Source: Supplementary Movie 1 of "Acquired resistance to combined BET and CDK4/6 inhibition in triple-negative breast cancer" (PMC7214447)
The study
The authors treat triple-negative breast cancer cell lines with the BET inhibitor JQ1 and the CDK4/6 inhibitor palbociclib, alone and together, and examine how the cells respond, including by filming live cells for 48 h from the moment of drug addition.

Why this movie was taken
It is the vehicle control. A SUM159 cell (human triple-negative breast cancer line) in DMSO, with no active drug. Green is H2B-GFP, which labels histone H2B and so the chromatin; red is membrane-TdTomato, which labels the plasma membrane. Single panel, 20X objective, widefield inverted microscope, one image every 10 min; 4 z-steps of 0.5 µm were acquired. The printed clock is hours:minutes after treatment and runs from 3:00 to 9:30. The file has 239 frames, more than the 10-min interval would give over that span, so successive frames may repeat a time point. No scale bar is given.

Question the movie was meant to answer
Without drug, what do the chromatin and the cell outline do over these hours, does the cell divide, and if so, when and how?

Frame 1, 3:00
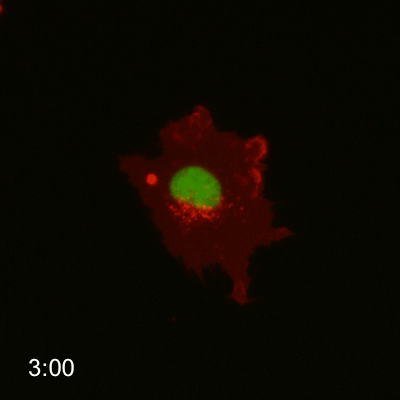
This is a single SUM159 cell, a triple-negative breast cancer cell growing without active drug, and it is in interphase. H2B-GFP sits in nucleosomes and so reports the chromatin, which fills one smooth oval nucleus with no condensed chromosomes; the small dim patches inside are probably nucleoli, where chromatin is sparse. This signal cannot tell G1, S and G2 apart.

The cell is flat, adherent and spread, with tapered processes that probably end at adhesions. Membrane-TdTomato is strongest in curled folds along one edge, as expected of actin-driven ruffles where overlapping membrane stacks up, so that margin is probably actively exploring. Puncta crowded against one side of the nucleus are probably endosomes and Golgi-derived carriers, which in many cells gather around the centrosome. The single large round body on the opposite side may be a big endocytic vacuole or attached debris.

In cycling cells, CDK4/6 with cyclin D helps inactivate Rb and permit S phase, while BET proteins such as BRD4 support transcription of growth and division genes. JQ1 and palbociclib target these two steps. This control asks what happens with both intact: whether the cell condenses its chromatin, rounds up, segregates its chromosomes and separates into two daughters, and how long that takes.

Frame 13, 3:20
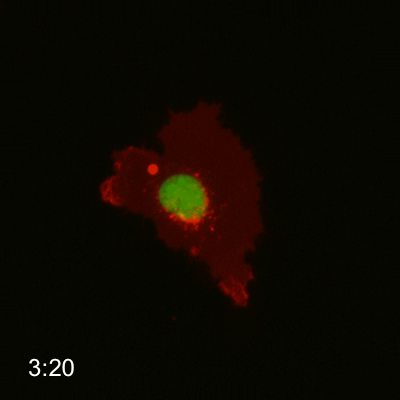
The cell is still in interphase and is redistributing its protrusive activity, so the ruffling margin at 3:00 was a short-lived exploratory front. By 3:10 those membrane folds are gone and the pointed process on that flank has pulled in. New protrusions form on the opposite side, near the round body, and by 3:20 they have become a broad lobe with a freshly ruffled tip. The tapered end also ruffles again, so the cell has at least two competing fronts and no settled direction.

In other migrating cells, local Rac activity drives Arp2/3 to build branched actin at such fronts, while myosin contraction and adhesion release withdraw other edges; that probably happens here too. The nucleus shifts modestly toward the new lobe, perhaps drawn by this cytoskeletal pull. The puncta gather closer and extend along its flank. The H2B-GFP signal stays diffuse without condensed chromosomes, and the cell remains spread, so nothing yet marks mitotic entry.

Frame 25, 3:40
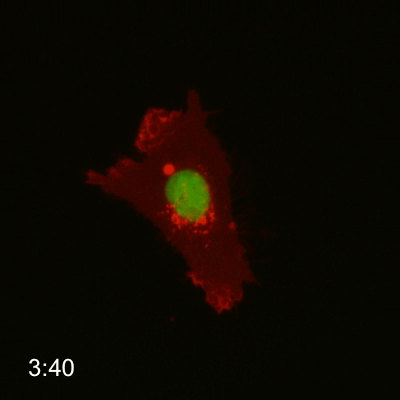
The cell is pulling in its broad, gently convex flank, and the thin strands left outside that edge by 3:40 are probably retraction fibres: membrane tethers still held at old adhesion sites as the cell body withdraws. Myosin II contraction with adhesion release is the likely cause. Retraction fibres also form during mitotic rounding, but here the withdrawal is one-sided, the cell stays elongated and the H2B-GFP chromatin remains diffuse, so this is still interphase motility.

The opposite side keeps exploring. The lobe that ruffled at 3:20 loses its folds and shrinks by 3:30, then extends again as a pointed arm. Beside it, a narrow projection at 3:30 gives way to a heavily ruffled lobe by 3:40, while the tapered end also keeps ruffling. Competition between fronts therefore continues.

The round body ends up against the nucleus, consistent with an inward-moving vacuole, although debris carried by rearward surface flow would look similar. The puncta now cluster mainly on the nucleus's tapered-end side.

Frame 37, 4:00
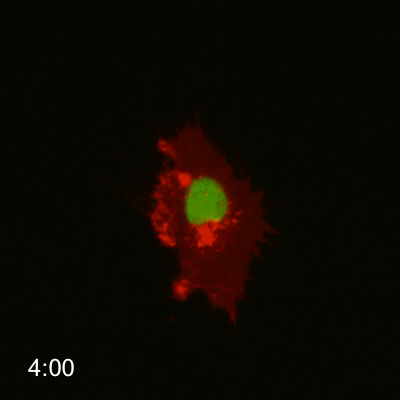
The cell reverses its polarity and then draws in its footprint, still in interphase. By 3:50 the lobe that ruffled at 3:40 has collapsed, leaving retraction fibres, while the flank that had been withdrawing pushes out two ruffled protrusions and the tapered end shortens. By 4:00 those ruffles are gone and that flank is spiky. The arm on the opposite side has also pulled in, leaving a heavily folded margin near the nucleus, and the tapered end has become a pointed tip beside a ruffled knob. Each front therefore lasts only about one or two 10-minute samples.

Withdrawal is no longer one-sided, so early loss of adhesion before mitosis is possible, but H2B-GFP shows no condensed chromosomes and ordinary motility explains it equally well.

The puncta have packed into a dense juxtanuclear mass, probably by dynein-driven transport toward the centrosome, perhaps helped by the shrinking cell body. The round body's identity remains unclear: at 3:50 a compact spot near the margin and a blurred one overlapping the nucleus are both candidates.

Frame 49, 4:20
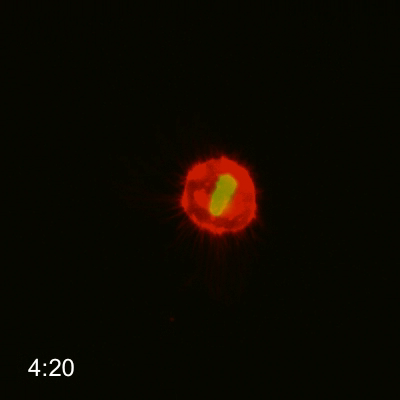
The cell enters mitosis and aligns its chromosomes within 20 minutes. By 4:10 the H2B-GFP chromatin is clumped with dark gaps, as in prophase, and the nucleus is indented where the packed membrane mass presses on it, probably around the centrosomes. By 4:20 the chromosomes form one compact bar, a metaphase plate seen edge-on, so the nuclear envelope has probably broken down and a spindle has captured them. Membrane patches flank the plate, perhaps vesicles gathered near the spindle poles.

The cell does most of its rounding in the first ten minutes: its footprint roughly halves between 4:00 and 4:10, then shrinks only slightly more as the cell becomes nearly spherical at 4:20, leaving retraction fibres all around. The chromatin has meanwhile moved about a third of a nuclear length toward the flank that was convex at 3:20, so the cell is rounding off-centre and leaves its longest fibres on the other side. In other cells, CDK1–cyclin B drives condensation and adhesion loss, while RhoA–myosin tension and osmotic pressure round the cell, making room for the spindle. The brighter membrane signal partly reflects greater thickness.

In hindsight, this cell was probably in G2 from 3:00, and the shrinkage by 4:00 may have been early mitotic withdrawal.

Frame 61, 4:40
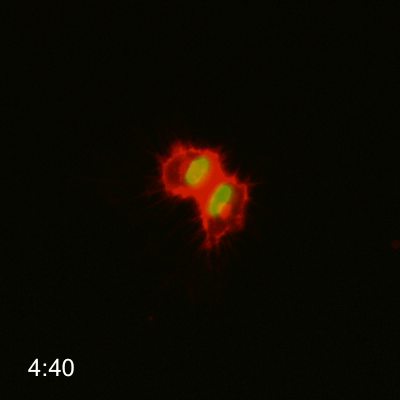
The cell segregates its chromosomes and begins to divide in two. At 4:30 it is still in metaphase: the single H2B-GFP plate has turned by roughly 20–30° since 4:20, probably because cortical dynein pulling on astral microtubules rotated the spindle. By 4:40 two compact chromatin masses lie apart along an axis nearly perpendicular to the 4:30 plate, so this reorientation fits the eventual division axis. Anaphase therefore began between these samples, presumably after the spindle checkpoint released APC/C to trigger cohesin cleavage. No lagging chromatin or bridge is visible, although widefield imaging could miss a thin one.

Membrane-TdTomato shows a waist between the masses, so cytokinesis is under way but incomplete. In other cells, spindle-midzone signals activate RhoA to build the actomyosin furrow. The daughters are already angular and spiky, perhaps starting to respread along retraction fibres. Membrane clusters beside both chromatin masses suggest that each daughter inherits some of the vesicle pool.

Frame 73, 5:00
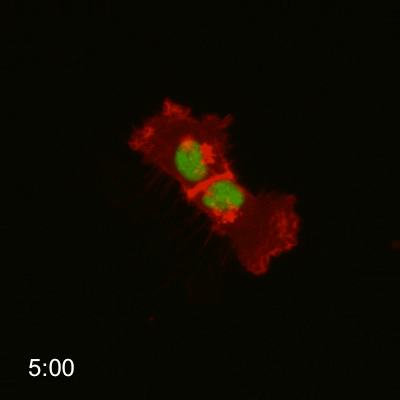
The cell exits mitosis as two daughters, which rebuild interphase nuclei and then spread apart. By 4:50 the H2B-GFP mass in the lower daughter is clearly larger and rounder, while the upper one is kidney-shaped where a membrane cluster presses on it. By 5:00 both are mottled oval nuclei, so the chromosomes are decondensing, probably as phosphatases reverse CDK1 phosphorylation and nuclear envelopes re-form. The two nuclei carry nearly equal total H2B-GFP at 5:00, consistent with an even split of the chromatin.

Membrane-TdTomato now forms a continuous bright band between the daughters, consistent with a completed furrow and two membranes pressed together edge-on. Abscission is a later step, and a thin midbody bridge could persist unseen.

Spreading is modest at 4:50 but rapid by 5:00, when each daughter has a broad ruffled lamella facing away from its sister. Falling cortical tension and polar Rac–Arp2/3 activity probably drive this. The fibre-rich flank stays largely uncovered, and over a third of the daughters' area lies outside the mother's 3:30–4:00 footprints, which weakens my idea that the fibres guide respreading. The upper daughter's membrane cluster lies beside its nucleus and the lower one's on the side away from its sister, probably re-forming Golgi and endosomes. The upper daughter also holds a separate, blurred round body like the one the mother carried. From visible condensation to spread daughters took about 50 minutes.

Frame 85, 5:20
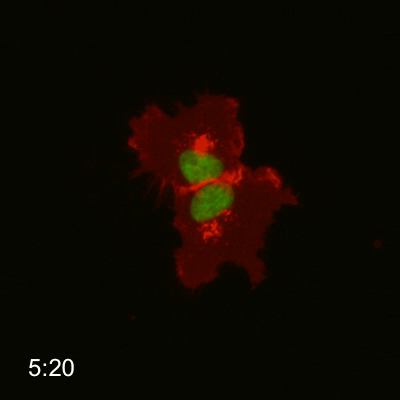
The two daughters settle into interphase, flatten and draw their nuclei together. The nuclei end about a quarter closer than at 5:00 as the pair pivots, so the first push apart is not sustained. H2B-GFP becomes dimmer and more even in both nuclei, which smooth into ovals by 5:20. Its total per nucleus hardly changes, so the same chromatin is spreading through a wider, flatter nucleus. They are presumably in early G1, where CDK4/6 activity would help decide whether each commits to another cycle.

The bright band between them thins but persists, so the daughters remain in contact; whether abscission has occurred is unresolved. At 5:10 both ruffle beside this contact as well as at outer fronts. By 5:20 they are broader, thinner sheets with fewer folds, and the lower daughter's front has split into two lobes, probably because the margin between them retracted. About half of their combined area lies outside the mother's 3:30–4:00 footprints, whereas in control epithelial cells daughters tend to refill the mother's outline along retraction fibres (PMC7614879). Much of this pair's fibre field is still empty.

The upper daughter's membrane cluster has swung from beside its nucleus to the side facing away from its sister, matching the lower one, which was already there. These clusters probably mark centrosome-associated Golgi and endosomes, so both daughters' internal polarity now points outward.

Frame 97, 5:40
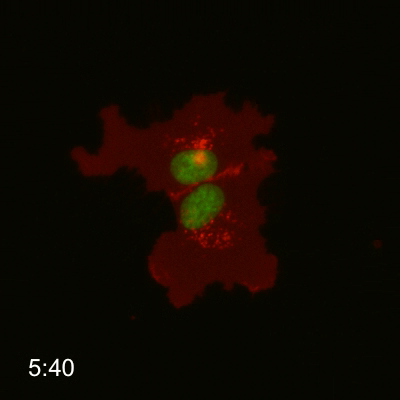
The daughters keep spreading as early interphase cells and begin to take on separate shapes while staying joined side by side. At 5:30 the folds on the outer fronts have largely gone and both cells are thin, scalloped sheets, so ruffle membrane has probably been laid down as flat lamella. By 5:40 the upper daughter has sent a long forked arm away from its sister across the formerly fibre-rich side, while the lower one has pulled in its side arm near the contact and broadened its far end. Protrusion and withdrawal thus compete in each daughter, as in the mother.

The contact band breaks into patches at 5:30, then narrows to a fine line at 5:40, probably as the abutting membranes flatten; abscission is still unresolved.

The compact membrane clusters loosen into scattered puncta, consistent with endosomes dispersing along interphase microtubules. The upper daughter's round body is distinct from these puncta: it moves from the edge of the cluster onto the nuclear area and is slightly blurred, so it probably lies above or below the nucleus. H2B-GFP shows smooth interphase nuclei with no recondensation.

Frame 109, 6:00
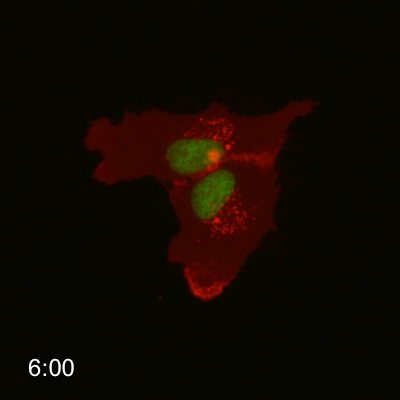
The daughters stop spreading and polarise, trading broad sheets for a few directed arms. By 5:50 the lower daughter has narrowed to a taper with spiky, fibre-trailing margins, and the upper one has shortened its forked arm and drawn its outer edge into a concave arc. Concave edges between fixed corners suggest actomyosin tension between adhesions. By 6:00 the upper daughter has two opposing arms, one regrown and broad, the other thin and pointed. The lower daughter has replaced its brief 5:50 flank ruffles with one crescent-shaped ruffling front facing away from its sister.

The contact thickens at 5:50, with a strong ruffle at one end that is gone by 6:00, so the abutting membranes are still being remodelled rather than steadily thinning. Abscission remains unresolved. The pair's shift at 6:00 is mostly a field shift, because debris moves too.

The round body is still blurred over the middle of the upper nucleus at 5:50, then sharpens and sits at the nuclear edge by 6:00, so it moves relative to the nucleus. A large endosome would behave this way. Both nuclei remain in interphase.

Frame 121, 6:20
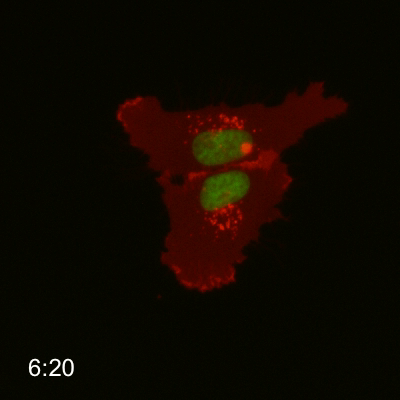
The daughters rework their fronts while their nuclei and membrane clusters settle into a more mirror-image layout, still in interphase. By 6:10 the upper daughter has drawn in most of its broad arm, leaving short projections, while its opposite arm has widened. Its nucleus has moved toward that widening arm, and the debris stays put, so this is real translocation, probably driven by actomyosin pull. The lower daughter's crescent front has collapsed, leaving retraction fibres, but by 6:20 a broad ruffled edge has regrown on the same side. Its outward polarity therefore outlasts the individual protrusion.

The contact ruffles heavily at one end at 6:10. By 6:20 that has subsided and a small cell-free gap lies there, so the daughters' adhesion is patchy; this does not settle abscission. The lower nucleus turns nearly parallel to its sister, with its puncta gathered more compactly on the outward side, as if nucleus and centrosome are repositioning together. The round body travels with the upper nucleus, supporting an intracellular location, though attached debris remains possible.

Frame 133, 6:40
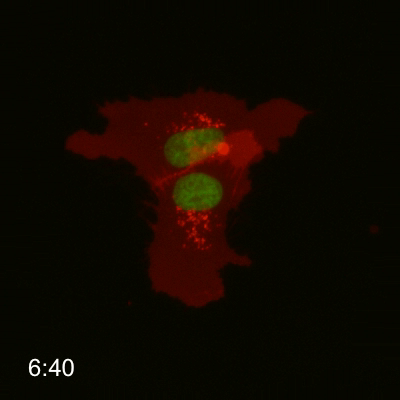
The daughters partly peel apart and then overlap again, while each rebuilds a front facing away from its sister. At 6:30 the contact band is gone and cell-free slits crossed by thin strands open at one end, probably membrane tethers at remaining adhesions. The lower daughter ruffles at the other end, and its nucleus swings that way, then mostly back by 6:40. A sharp-edged patch of stronger membrane-TdTomato then appears beside the round body, with signal also across part of the upper nucleus, so one daughter's lamella has probably slid over or under the other. The widened band end at 6:20 may likewise have been overlap rather than only ruffling. Abscission remains unresolved.

The upper daughter pushes a rounded lamella from its membrane-cluster side at 6:30 while its arms thin; by 6:40 this has become a broad front and the arms widen. The lower front withdraws, then regrows smooth, again outliving a single protrusion. H2B-GFP still shows interphase nuclei. Debris reveals that the pair's overall displacement is mostly field shift.

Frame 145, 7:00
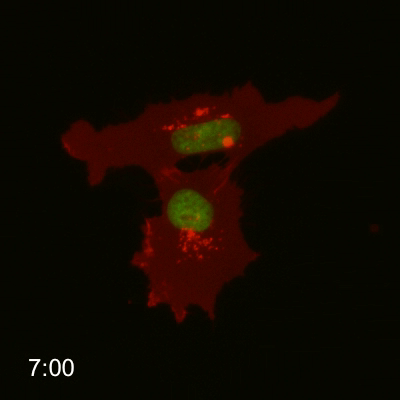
The daughters pull apart in earnest, but contacts still hold them at either end of their shared border. By 6:50 strand-crossed holes open between the nuclei; by 7:00 they have merged into a larger gap with few strands, and the nuclei are clearly farther apart. Debris stays put, so this is real separation, probably opposing traction from two outward-polarised cells peeling adhesions and leaving membrane tethers. The bright membrane patch shrinks, then vanishes as they separate, supporting overlapping lamellae. Abscission remains unresolved, since a midbody bridge could hide in the remaining contacts.

The upper daughter's broad outward front breaks into projections by 6:50, then mostly withdraws, leaving two long opposing arms. Its nucleus lengthens along that axis, probably under cytoskeletal tension. The round body stays with it after the overlap goes, favouring this daughter as its owner. The lower daughter ruffles at its far end at 6:50; by 7:00 ruffling has spread to one flank and its end is spiky, while its body broadens. Both nuclei remain in interphase.

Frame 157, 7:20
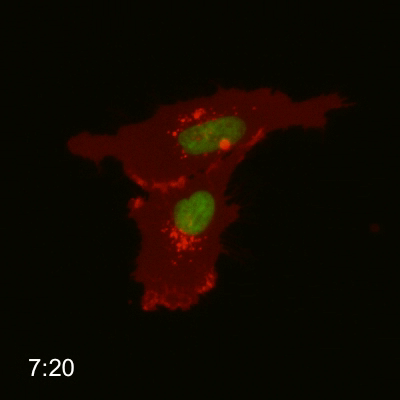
The daughters halt their separation and rebuild their contact with new membrane, while their nuclei stay about as far apart as at 7:00. By 7:10 the gap has narrowed and ruffles appear along the border. By 7:20 the upper daughter has pushed a convex, ruffle-edged lamella toward its sister, leaving only small holes, so the border closes by extending membrane rather than by the cell bodies returning. The ruffled seam probably marks lamellae meeting or overlapping; abscission remains unresolved.

The lower daughter withdraws one flank by 7:10, leaving retraction fibres, and ruffles in several places. By 7:20 this activity is concentrated at a broad outward front, so its polarity persists. Its nucleus becomes smaller and brighter in H2B-GFP, then notched by 7:20. Total H2B-GFP changes little, and the diffuse chromatin and spread cell argue against prophase; the narrowing cell has probably squeezed the nucleus taller and creased its envelope.

The upper daughter's arms narrow and leave fibres, perhaps freeing membrane for the new lamella. The round body shifts along its nuclear edge, so it is not fixed to the nucleus.

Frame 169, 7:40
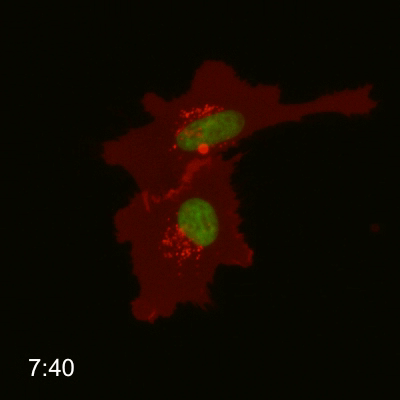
The daughters seal most of their shared border while their nuclei resume moving apart, both still in interphase. At 7:30 a row of small holes and a broad patch of stronger membrane-TdTomato mark patchy, probably overlapping contact. By 7:40 the holes have closed along an oblique seam, though a cell-free notch has opened at one end, and the nuclei are about 15% farther apart than at 7:20. The daughters are thus stretching while lamellae keep bridging them; abscission remains unresolved.

The upper daughter stretches one arm into a thin stalk with a paddle-like tip by 7:30, then pushes a broad lobe away from its sister by 7:40 as its opposite arm shortens. The lower daughter's front smooths, then narrows and becomes uneven while both flanks protrude, so its outward polarity weakens. Its puncta loosen.

The lower nucleus loses its notch by 7:30 while still compact, then widens by about 10% by 7:40 as the cell broadens. Its total H2B-GFP stays steady, supporting reversible mechanical creasing and squeezing rather than prophase. The round body keeps sliding along the upper nucleus's sister-facing edge, consistent with a mobile vacuole, although attached debris remains possible.

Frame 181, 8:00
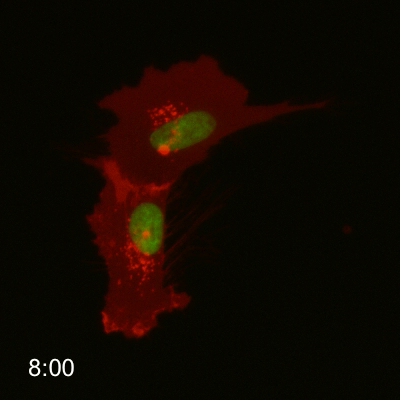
The lower daughter withdraws an entire flank and regains its outward polarity, while the upper one rebuilds its front; both remain in interphase. At 7:50 the lower daughter ruffles at its far end and beside its sister. By 8:00 the flank under the earlier notch has retracted, leaving long retraction fibres, and its nucleus has moved away from them. Debris is steady over these ten minutes, so this is real translocation, probably from rear adhesions releasing under myosin tension. The nucleus, rounder at 7:50, lengthens along the narrowed cell.

The upper daughter's lobe collapses into a concave edge by 7:50, then spreads by 8:00 as a broad lamella on its membrane-cluster side, again facing outward. Its stalk loses the paddle and thins, perhaps releasing membrane and tension for that front.

The contact opens a small hole at 7:50, then becomes a shorter band with a bright wedge at one end, probably overlapping or folded lamellae; abscission remains unresolved. A new membrane spot over the lower nucleus is probably an endosome lying above or below it.

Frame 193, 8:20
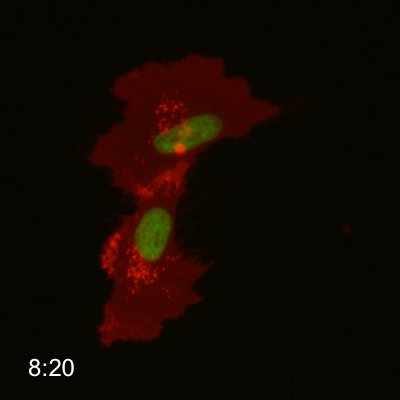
The lower daughter swaps protrusion and withdrawal between its two flanks, so the flank lost at 8:00 was only a temporary rear. By 8:10 ruffles spread onto that flank's retraction-fibre field while the opposite flank pulls in, leaving fibres of its own. By 8:20 the pattern has partly reversed: ruffles return on the opposite flank beside the puncta, while the fibre-rich side withdraws next to the nucleus but flattens into a broad lamella nearer the far end. Shifting Rac and myosin activity could drive this.

The upper daughter extends a rounded arm by 8:10 as its outward front shrinks. By 8:20 its long stalk has collapsed into a short corner trailing fibres, the arm has shortened and the front has broadened, consistent with redistributed membrane and tension. Its nucleus narrows.

The contact shrinks to a neck with small holes, then reseals along an oblique, probably overlapping seam; abscission remains unresolved. The spot over the lower nucleus has left by 8:10, supporting a mobile endosome. Both nuclei remain in interphase.

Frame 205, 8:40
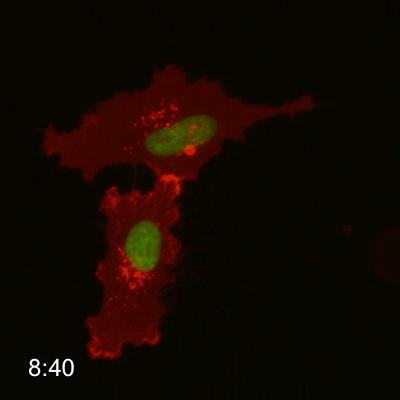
The daughters lose all broad contact, then rejoin through a narrow lamella. By 8:30 a clear gap separates them, crossed only by several thin strands, probably membrane tethers. This is the best evidence so far that cytokinesis left two separate bodies, though one strand could still conceal an intercellular bridge. The lower daughter's nucleus has moved away from its sister and rounded while the debris stays put, consistent with adhesion failure followed by cortical recoil.

The lower daughter then ruffles along its sister-facing edge and by 8:40 pushes a finger back across, making a bright, probably overlapping contact. Its opposite end ruffles too, while the arm on its fibre-rich flank withdraws, leaving a column with a front at each end.

The upper daughter stretches out by 8:30: its outward front withdraws, one end ruffles, and the lost stalk regrows along its old fibre trail, supporting fibre-guided re-extension. By 8:40 the ruffles subside, the stalk shortens and an outward lobe forms. Both nuclei remain in interphase.

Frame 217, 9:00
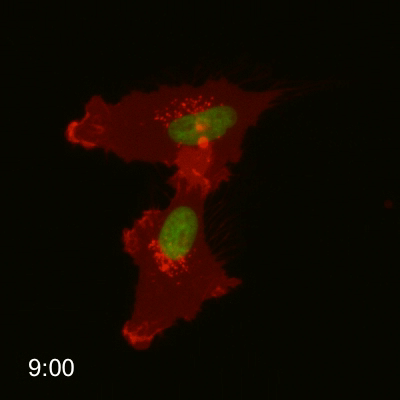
The daughters draw back together and widen their narrow contact, while the upper one gives up its outward front; both remain in interphase. By 8:50 the lower daughter's finger is a streaked neck and the nuclei are about a tenth closer than at 8:40, mainly because the upper one has moved toward its sister. The neck probably pulls the cell bodies together. By 9:00 a patch of stronger membrane-TdTomato reaches almost to the round body, so one lamella has probably slid under or over the other, although the nuclei have begun to part again. Such overlap fits two separate cell bodies but does not settle abscission.

The upper daughter's outward edge withdraws, leaving fibres, and its stalk shrinks to a trailing tip. Ruffles run along its sister-facing edge at 8:50, then concentrate at the end opposite the stalk. Its puncta still lie mostly on the outward side, so they do not dictate where the front forms.

The lower daughter re-ruffles across its fibre-rich flank by 8:50, then withdraws beside the nucleus by 9:00, leaving parallel retraction fibres, while its smoothed far end ruffles again. Myosin contraction probably drives this withdrawal. The shift of the whole pair by 8:50 is mostly field shift, but the approach of the nuclei is not.

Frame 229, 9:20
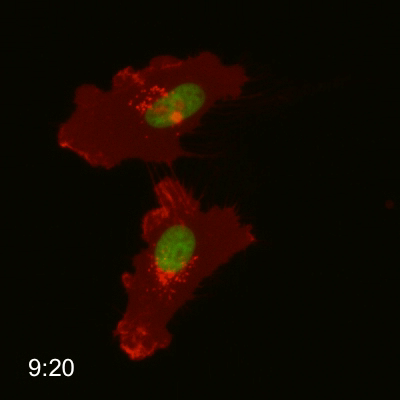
The daughters lose their broad contact again and move apart as two separate cell bodies, both in interphase. By 9:10 the bright patch has vanished and a gap opens, crossed by parallel strands, probably membrane tethers, which fits sliding lamellae rather than fused cytoplasm. By 9:20 fewer strands remain and the lower daughter pushes a streaked lobe toward its sister along them, perhaps rebuilding contact. One strand could still conceal a midbody bridge, so abscission stays unresolved.

The upper daughter re-extends its stalk with a paddle tip by 9:10, then withdraws it and the adjoining flank by 9:20, leaving a field of long retraction fibres. Its nucleus moves away from them while the debris stays put, so this is real translocation, probably rear release under myosin tension. It spreads and ruffles again on its puncta side, restoring the outward front.

The lower daughter reoccupies its fibre-rich flank with a ruffled lamella by 9:10, which smooths by 9:20 as ruffling returns beside its nucleus and intensifies at its far end. Its nucleus rounds up, probably as the neck's pull is lost.

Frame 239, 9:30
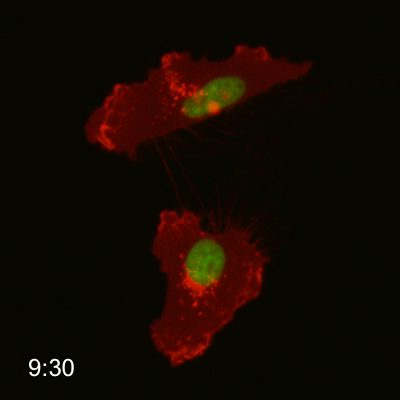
The daughters move farther apart and end the movie as two interphase cells, linked only by a few thin strands. Their nuclei separate further, a change that the field shift cannot explain. Both facing edges withdraw: the lower daughter's streaked lobe shortens to a small ruffled stub, and the upper one's sister-facing corner collapses into a nearly straight, fibre-trailing edge, probably under myosin tension. A strand could still hide a midbody bridge, so abscission remains unresolved.

The upper daughter narrows and stretches as its stalk end re-extends and its opposite end ruffles heavily; its nucleus lengthens too. The lower daughter loses the arm on its fibre-rich flank, leaving radiating retraction fibres, but bulges and ruffles farther along that flank as its far end broadens.

For this untreated cell, visible condensation at 4:10 led to segregated chromosomes by 4:40 and two nuclei by 5:00. Neither daughter has recondensed its chromatin since, though H2B-GFP cannot show whether either has committed to S phase.

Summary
This untreated SUM159 cell divided once, coupling chromosome segregation to a reversible change in adhesion and shape. From 3:00 to 4:00 it was a spread, motile interphase cell whose ruffling fronts rarely lasted beyond two samples. By 4:10 its H2B-GFP chromatin was clumping and its footprint had roughly halved; by 4:20 it had a metaphase plate and lay among retraction fibres, which probably kept it anchored. The plate had turned by 4:30, and by 4:40 two chromatin masses lay on either side of a furrow. CDK1–cyclin B, then APC/C and RhoA–myosin, probably drove these steps, as in other cells. By 5:00 two nuclei with nearly equal H2B-GFP had re-formed and the daughters were spreading quickly, about half of their area soon falling outside the mother's recent footprints.

Afterwards both daughters stayed in interphase, with competing protrusion and withdrawal. Their nuclei came closer by 5:20, stayed near each other until 6:40, then moved apart with brief returns, from just under one mother-nucleus length at 6:40 to about one and a half at 7:20 and three at 9:30. The borders meanwhile peeled and overlapped again. They lost broad contact at 8:30, rejoined by 8:40, and moved apart from 9:10, with only thin strands between them at 9:30.

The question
The movie answers the main question clearly for this one cell: without drug it divides, bipolarly, into two daughters of roughly similar size, each with one nucleus. The 4:10 frame shows condensation, 4:20 and 4:30 metaphase, 4:40 segregation with furrowing, and 5:00 re-formed nuclei. Each time carries about 10 minutes of uncertainty, and anaphase began between 4:30 and 4:40. I saw no lagging chromatin or bridge, but widefield imaging could miss small ones. The outline rounds, furrows, respreads and then separates. Abscission timing is unresolved, as is the daughters' commitment to S phase. One control cell cannot establish normal variability or any drug effect.

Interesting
1. The daughters' membrane clusters took up roughly mirror-image positions facing away from the sister (5:20, 6:20), and fronts often formed there. The upper cluster first lay beside its nucleus and swung outward only between 5:00 and 5:20, so this layout is at least partly built after division. It persisted better in the lower daughter than in the upper. It might help siblings disperse, but fronts also formed elsewhere. Test: label centrosomes and Golgi, score many sibling pairs, and displace the centrosomes.

2. The daughters repeatedly lost and remade contact, with brighter patches that vanished on peeling (6:40–7:00, 9:00–9:10). Weak adhesion with lamellae sliding over each other would explain this; a persistent intercellular bridge might also tether them, and in HeLa cells pulling by the daughters delays abscission (PMC9730121). I am fairly sure of the cycling, unsure of the cause. Test: confocal imaging with cadherin, midbody and ESCRT-III markers, then cut the strands by laser.

3. The upper daughter carries a large round membrane body from at least 5:00 to 9:30, about the same width as the mother's at 3:00. It could be an unequally inherited vacuole. Candidate bodies are visible during mitosis, but the bright, crowded membrane signal leaves continuity unproven, and debris remains possible. Test: pulse-label endosomes and lysosomes, then track them in 3D.

